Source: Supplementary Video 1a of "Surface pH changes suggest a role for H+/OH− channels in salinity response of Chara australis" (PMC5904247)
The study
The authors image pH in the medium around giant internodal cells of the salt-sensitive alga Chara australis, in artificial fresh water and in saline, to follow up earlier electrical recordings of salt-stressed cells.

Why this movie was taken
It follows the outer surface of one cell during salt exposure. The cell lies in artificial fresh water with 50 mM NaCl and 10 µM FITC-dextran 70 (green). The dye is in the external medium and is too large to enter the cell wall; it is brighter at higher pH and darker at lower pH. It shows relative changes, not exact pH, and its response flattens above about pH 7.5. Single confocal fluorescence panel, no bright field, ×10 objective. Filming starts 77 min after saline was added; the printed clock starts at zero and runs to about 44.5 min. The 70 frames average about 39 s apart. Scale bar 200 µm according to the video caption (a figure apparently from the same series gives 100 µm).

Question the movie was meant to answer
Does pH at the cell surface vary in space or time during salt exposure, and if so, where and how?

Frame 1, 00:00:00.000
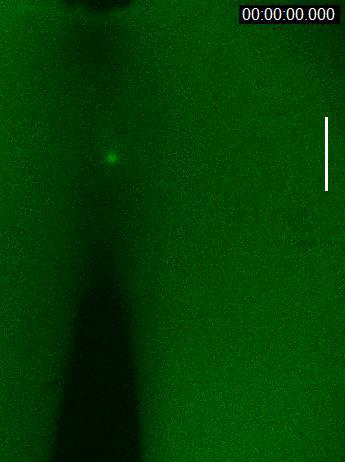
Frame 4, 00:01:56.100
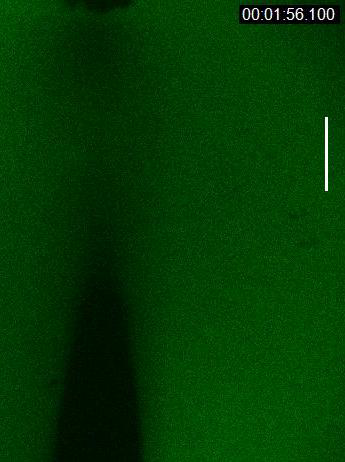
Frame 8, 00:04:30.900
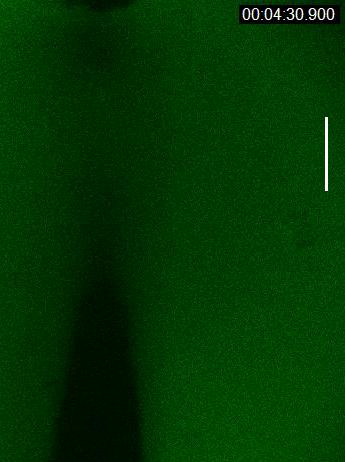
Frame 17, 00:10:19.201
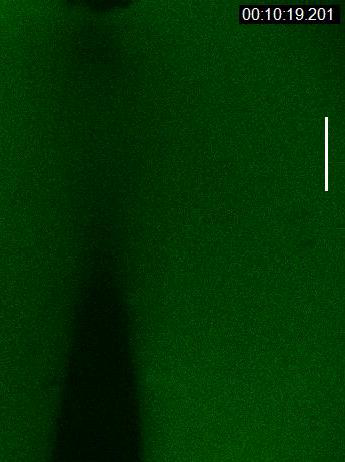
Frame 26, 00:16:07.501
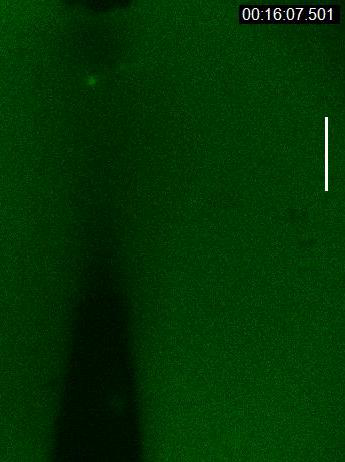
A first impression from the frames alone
Activity matures from rare brief sites to several concurrent, long-lived sites. Seen: up to 13:32 only a few spots appear, each lasting under about two minutes, with silent gaps. From 18:42 one site remains lit to the end, and by 40:38 five sites are lit together, several for minutes. Inference: channel open time, or the number of channels per cluster, grows as salt stress proceeds. An alternative the notes did not weigh is that repeated 488 nm scanning itself progressively drives the imaged region, through photosynthesis-linked alkalinisation or photodamage. One cell with no control cannot separate these.

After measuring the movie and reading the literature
Alkaline spots last longer later under salt
In one salt-stressed giant algal cell, brief patches of high pH at the surface are later joined by a handful that stay lit for many minutes, which the authors already plot from this same recording and explain as proton/hydroxide channels staying open longer.

The cause of this change cannot be tested here: there is no membrane potential, no unscanned region and no salt-free long scan for this cell. The change itself is real, but its 'longer-lived' part rests on five sites.

A salt-stressed Chara cell dots its surface with small alkaline patches. In the first 14 minutes of this movie there were seven, none longer than three sampled frames, and 14 of 23 frames were empty. In the last third an average of 3.9 were lit together and at most eight. One site lit at 18:42 was detected in 40 of 41 frames to the end, though faded. Implanted test spots were found equally well in all thirds, so early scarcity is not poor detection. A small focus change is not wholly excluded: the half-brightness contour moved 9 pixels, although the steepest edge stayed put.

'Matures' is too smooth a word. Onsets ran 7, 22 and 14; without long sites, late activity falls back to 0.6 per frame. Long sites were 0 of 7, 1 of 21 and 4 of 14 by third. First against last third is not significant (p 0.25); a permutation test on onset time gives p 0.02-0.06.

The finding is already in print. Figure 4 of the source paper is this very recording; its kymograph matches one made here, and the text says some spots persisted longer after longer exposure. A later paper repeats that spot lifetime increases, citing that figure.

The authors explain it by depolarisation holding H+/OH- channels open. Salt dependence is backed by sorbitol (14 cells), zinc (5) and washout (10), but none of these tests lifetime. Three things speak against a simple late switch. The example voltage trace is still near -180 mV some 70 minutes after salt. In Figure 3, at least two of four positions lit at 80 minutes are lit in all later stacks. And another cell, in video 1b, holds a spot for over three minutes at about 31 minutes.

The reader's caveat that laser scanning might drive the rise stands as untested; a word search found no discussion of it. Against it, Figure 3 rises from 4 to about 16 spots with far fewer images per time point, although scanning between stacks is unstated, and video 1b shows no rise in ten minutes. Channel open time versus channel number is untested, and this dye cannot separate them.

Overall: a confirmed observation in one cell, already published, with one missing control.

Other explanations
1. Repeated 488 nm scanning drives part of the rise (about 12% as main cause; not excluded as contributor). For: 2095 scans of one field; spots are said to start 10-18 min after salt, yet 14 of the first 23 frames at 77-91 min are empty and the field fills after about 15 min of filming. Against: Fig. 3 rises with far fewer images per time point (scanning between stacks unstated); video 1b shows no rise over 10 min of scanning. Needed test (unscanned region imaged late; lower dose) cannot be run.
2. Chance sampling of a stationary process with a minority of long sites (about 10%). For: Fisher p 0.25, permutation p about 0.05, early fixed positions in Fig. 3. Against: early lack of onsets (p 0.0008-0.04 v. middle third).
3. Declining wall H+ buffering (about 5%). The paper invokes it for the first ~15 min; should be spent by 77 min. Untested.
4. Focus drift, bleaching, display scaling (about 3%). Steepest edges stable and implanted spots equally detectable, but half-contour moves 9 px and axis/bulk ratio rises.
5. Wound-wall or epiphyte spots (low): those are stationary throughout in fresh water; these switch on mid-film. No bright field in this movie.

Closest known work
PMC5904247 (source, opened): same cell, same recording, same conclusion. Left over here: onset counts by third, the borderline statistics, and the untested scan-dose caveat.
PMC8738779 (opened): says that after hours in saline 'the lifetime of the alkaline spots increases (see Fig. 4 of Absolonova et al. 2018)', with the same depolarisation account.
PMC4412000 (opened): review; salt-induced voltage noise, diminishing as more channels are thought active; electrical, not imaging.
PMC5640205 (opened): FITC-dextran alkaline spots at microperforations without salt; mechanical injury, not laser scanning.
PMC6820879 (not opened, search result only): band growth autocatalytic, decay diffusive; bands, not salt spots.

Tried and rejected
5 SD detection gave 25 detections in spot-free medium: rejected. Bottom-edge tracks left out. Thresholds of 10, 12, 15 and 20 SD gave the same direction. Poor early detection rejected by implanting spots. Fisher test of long fraction was not significant. Video 1b tried as replicate of the slow rise: too short, and no rise. My earlier count of about 3 spots in Fig. 3b is corrected to 4 after enlarging. A check failed and a check failed at plotting; both were rerun. Other search hits not relevant.

